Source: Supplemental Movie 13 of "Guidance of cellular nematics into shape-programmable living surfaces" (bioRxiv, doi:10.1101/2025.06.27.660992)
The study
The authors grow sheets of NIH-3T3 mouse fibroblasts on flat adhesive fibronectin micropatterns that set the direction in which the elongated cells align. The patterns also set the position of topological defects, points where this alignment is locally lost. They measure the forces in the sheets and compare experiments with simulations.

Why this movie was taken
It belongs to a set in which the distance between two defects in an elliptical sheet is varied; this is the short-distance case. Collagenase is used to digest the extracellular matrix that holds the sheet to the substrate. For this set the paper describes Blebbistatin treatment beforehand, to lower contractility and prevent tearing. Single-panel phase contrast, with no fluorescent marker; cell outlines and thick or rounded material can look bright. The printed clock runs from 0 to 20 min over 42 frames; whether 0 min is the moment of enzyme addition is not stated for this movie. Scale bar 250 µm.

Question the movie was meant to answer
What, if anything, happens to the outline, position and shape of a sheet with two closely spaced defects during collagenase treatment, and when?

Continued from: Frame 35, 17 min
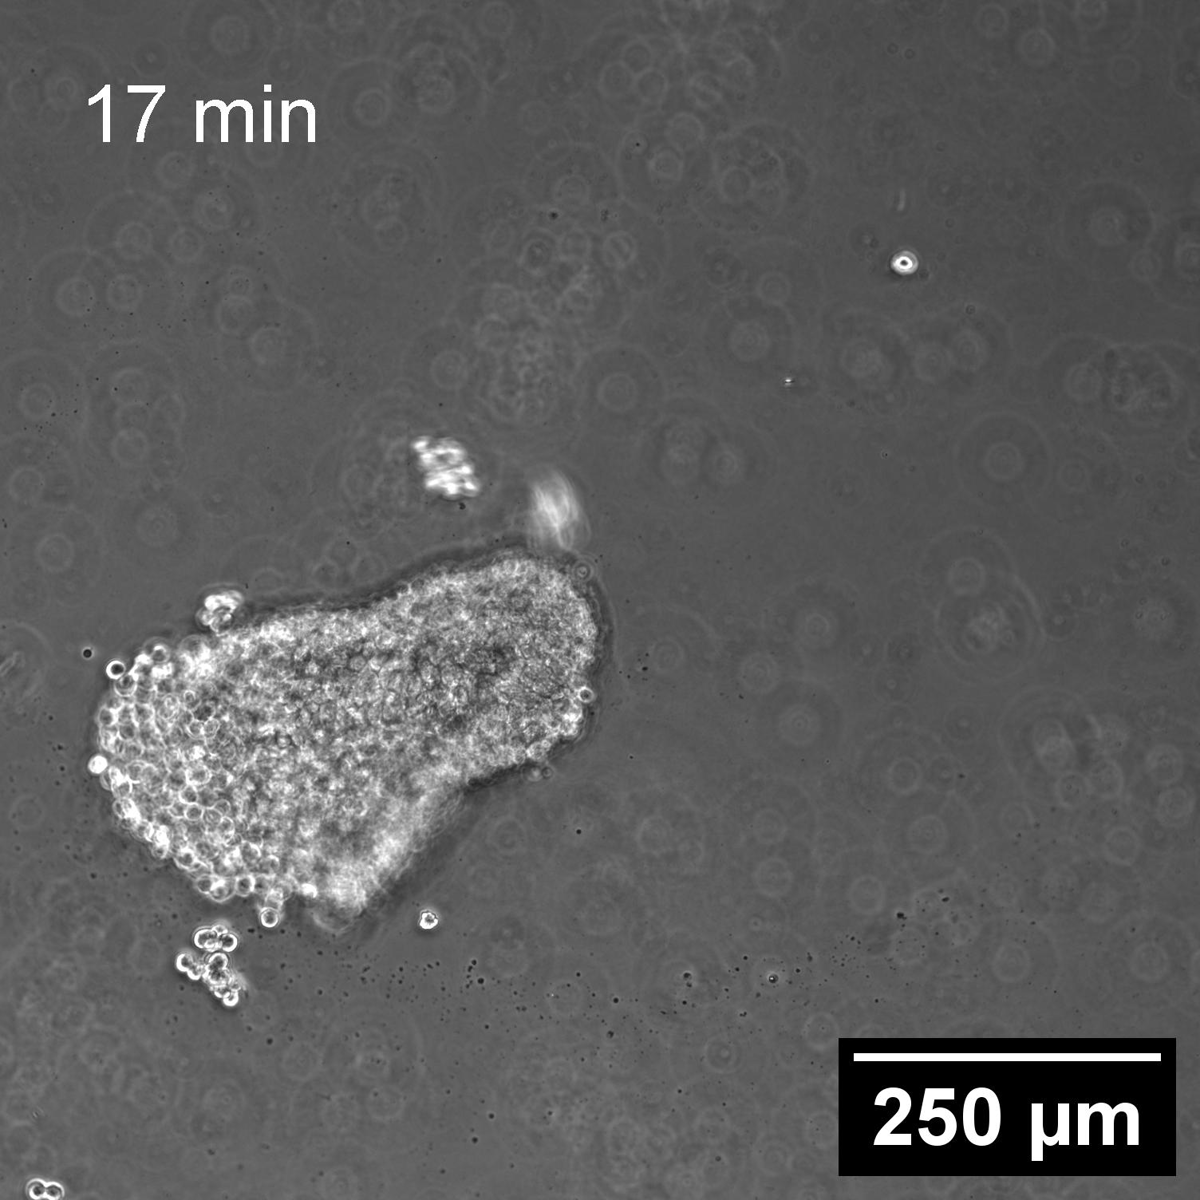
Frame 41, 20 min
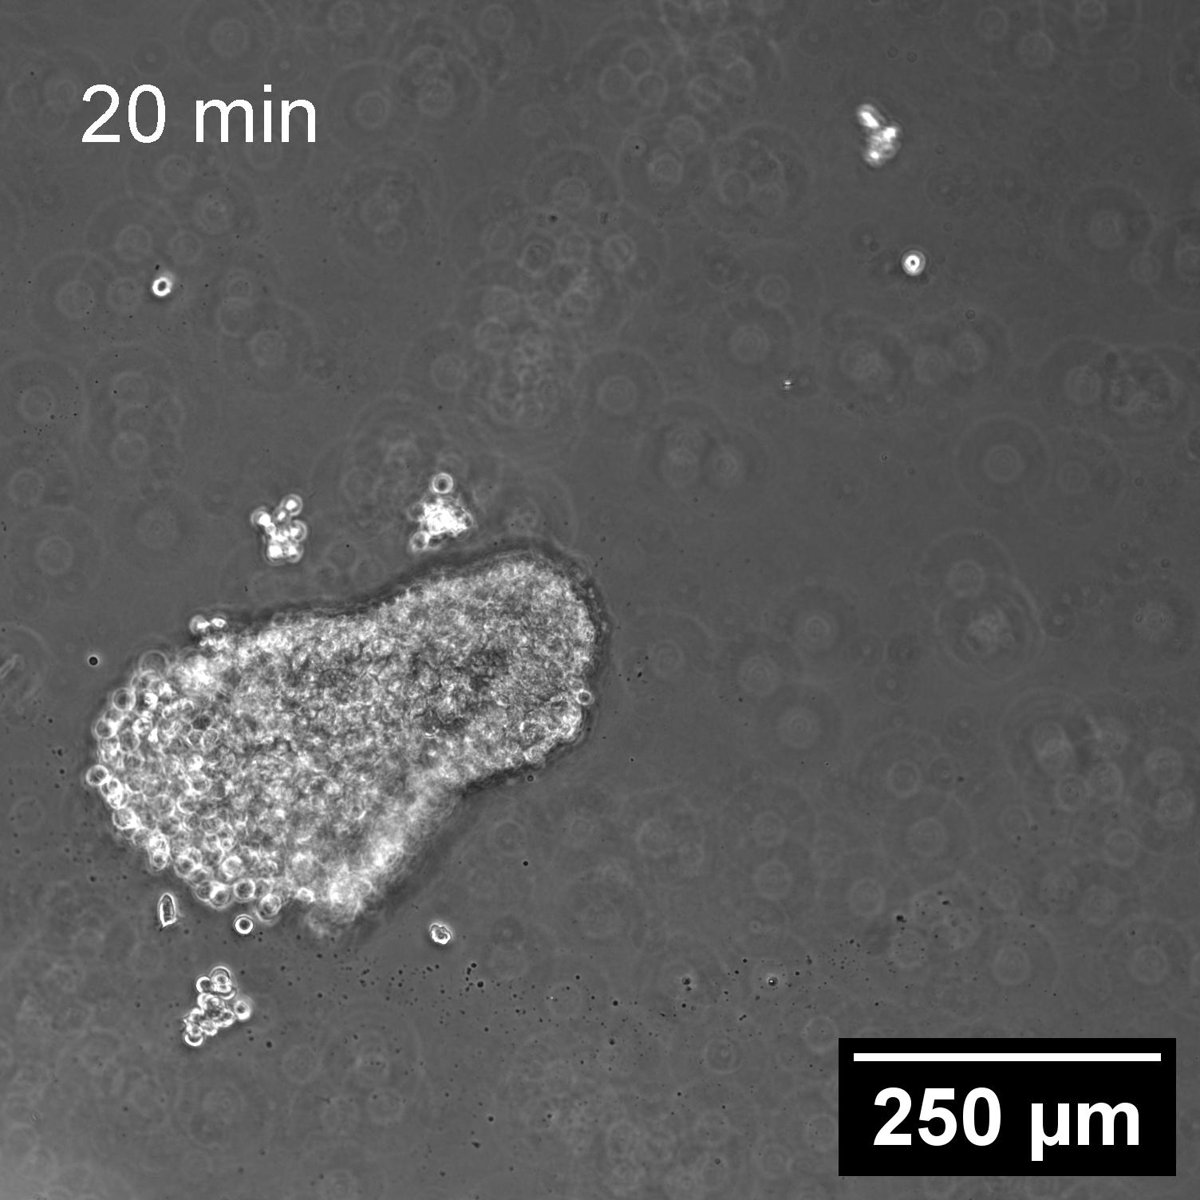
The two-lobed tissue is close to mechanical rest: over the last three minutes its length, waist and lower fold do not measurably change. Only the late-end lobe still creeps, its tip swinging another 5–10 µm toward the lower flank while the early-end lobe stays fixed. Cohesion between cells, perhaps with undigested matrix, still holds the tissue together, and no tear has opened.

The loose fringe rearranges more. The recent arrivals on the upper shoulder of the late end slide about 20–40 µm over the margin and onto the sheet, so they were not fixed in place. A rounded cell beside the lower margin moves about 20 µm away; it drifted in from outside many minutes ago, so it is not a cell shed by the sheet. Clusters above the sheet approach it by 20–40 µm while those below recede in the same direction, which fits flow and not a pull from the tissue. The late lobe swings the same way, so flow may also be nudging it.

Overall, the attached ellipse collapsed mainly in the first five minutes, then relaxed slowly to about one-fifth of its starting projected area. It probably ends as a folded body. Its asymmetry seems to follow uneven release; this movie alone cannot assign it to the two defects.

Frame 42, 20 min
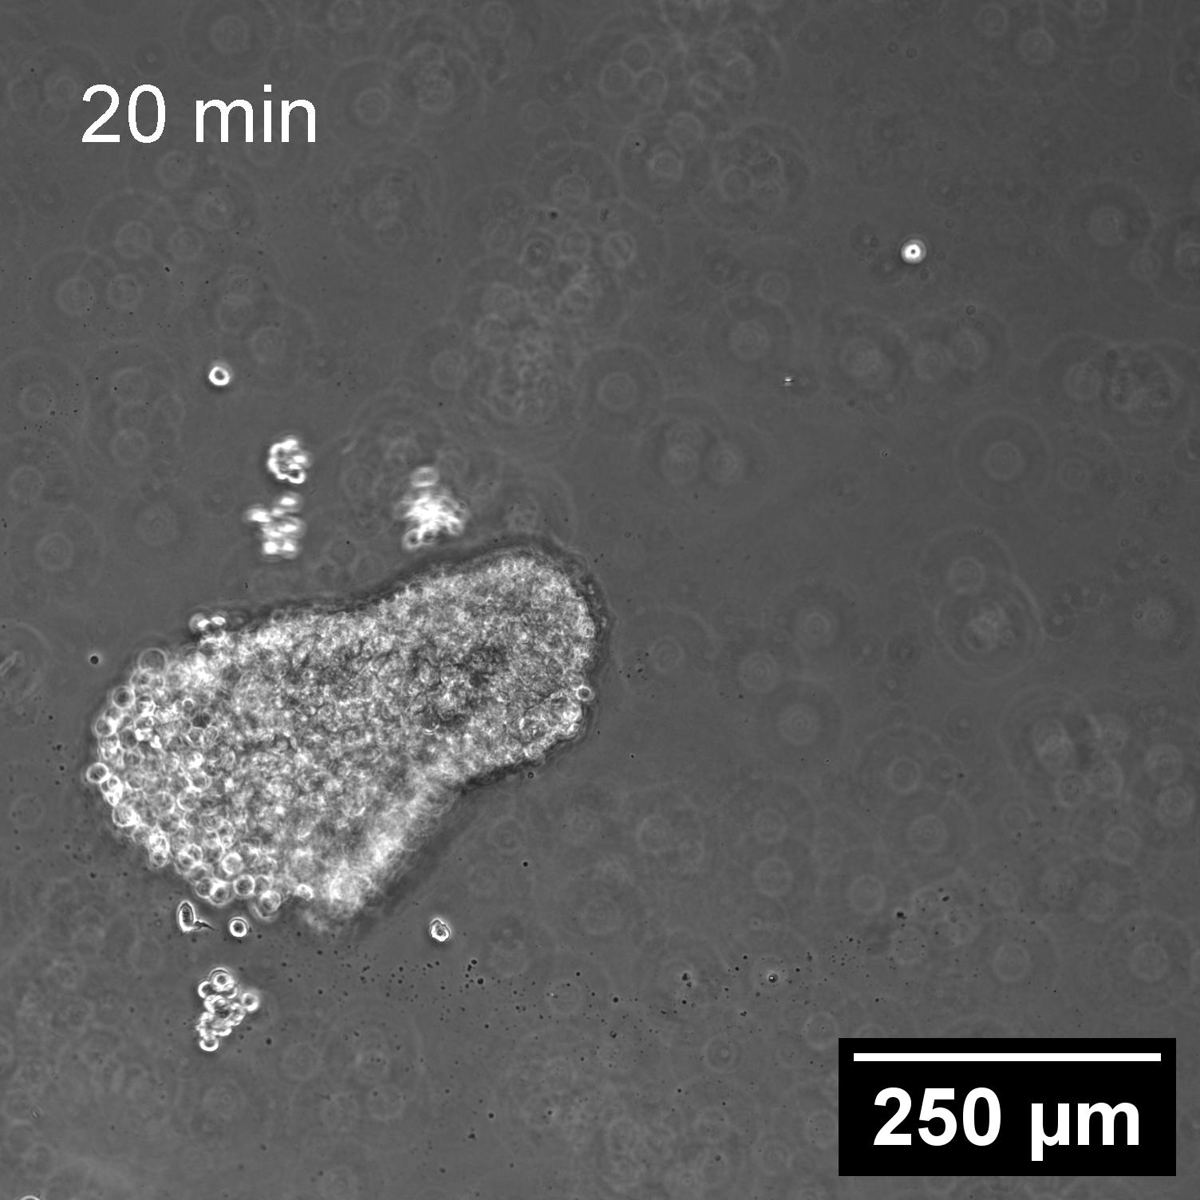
The folded tissue stays close to mechanical rest through this last, brief interval: both lobes, the waist and the lower fold hold their outline and position, and the packed cells of the late-end lobe keep the same neighbours. Collagenase has removed much of the anchorage that once held the sheet's shape, but cohesion between cells, perhaps with leftover matrix, still holds the body together. The slow swing of the late-end lobe is too small to see in one interval.

Only unattached material clearly moves. A single cell travels about 90 µm, one distant cluster disappears from view and another appears above the sheet. The two clusters closest to the upper flank look smeared while the tissue stays sharp, probably because they move during image capture.

The rounded visitor beside the lower margin moves only about 5 µm more, and no cell is seen to leave the sheet. Nearby clusters shift by a few micrometres in different directions, so local, changing currents fit better than one common flow.

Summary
These fibroblasts form a cohesive sheet whose actomyosin tension is balanced by matrix anchorage. When collagenase weakens that anchorage, the tension can shorten and bend the tissue. At 0 min the cells formed concentric rings in an attached ellipse of about 880 by 600 µm, with two +1/2 defects about 300 µm apart. Within about a minute one end of the long axis had retracted strongly while the other lagged. By 2 min the sheet measured about 465 by 400 µm, and ridges suggested that its margin was lifting, buckling or curling. The late end then released, and a nearly closed ring of ridges appeared at 3 min. Between 3 and 4 min the body shifted slightly toward the late end; between 4 and 5 min its margins moved far more than its middle, and it became two-lobed. Slow relaxation followed until about 14–17 min, mainly on the lower flank, after which the outline barely changed to 20 min apart from a slow swing of the late-end lobe. The tissue ended about 400 µm long with roughly one-fifth of its starting projected area. Its cells rounded up but stayed together, and no tear was seen.

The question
The outline collapsed from an ellipse to a rounded, ridged body by 2 min, and to a lopsided two-lobed body by 5 min. This body became smoother and waisted by 14 min and was nearly unchanged at 20 min. Its centre moved roughly 200 µm toward the late end, mostly by 5 min. Uneven retraction and unfolding of the margins account for most of this: cells in the middle moved only about 50 µm, nearly all between 3 and 8 min. The movie answers only partly, however. Three-dimensional shape is inferred from ridges and blur, though in a two-defect sheet of the same study with labelled nuclei, nuclei disappear from the substrate plane under a similar blurred rim while central nuclei stay, which supports a lifted, cup-like margin. The lobes cannot be matched to the defects, and the study's sheet with widely spaced defects also ended lopsided with a side lobe. One sheet, without an untreated control or known enzyme timing, cannot isolate the effect of defect spacing or of collagenase.

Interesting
Small outside clusters stayed put while the sheet lost most of its area; some held until after 11 min. Sheet tension may help break anchors weakened by collagenase. I am moderately sure of the timing but not the cause, since clusters may rest on different matrix. Graded Blebbistatin, with fibronectin and adhesion imaging, would test this. Stored elastic recoil may matter too: NIH-3T3 sheets peeled from patterned substrates contract despite drugs that modulate cytoskeletal remodelling (PMC13274700).

A ridge formed at each end soon after local release. This could reflect compressive buckling, or curling if tension differs between the sheet's top and bottom. The sequence is clear; the mechanism is uncertain. Fast confocal or light-sheet imaging, with myosin mapped through the thickness, could separate them.

Rounded cells remained packed for at least 15 min without tearing. Cadherin adhesion may survive this treatment, or residual matrix may bind the cells. I am confident of the cohesion, not its source. Calcium chelation or N-cadherin blocking, compared with longer digestion and matrix staining, would help decide.

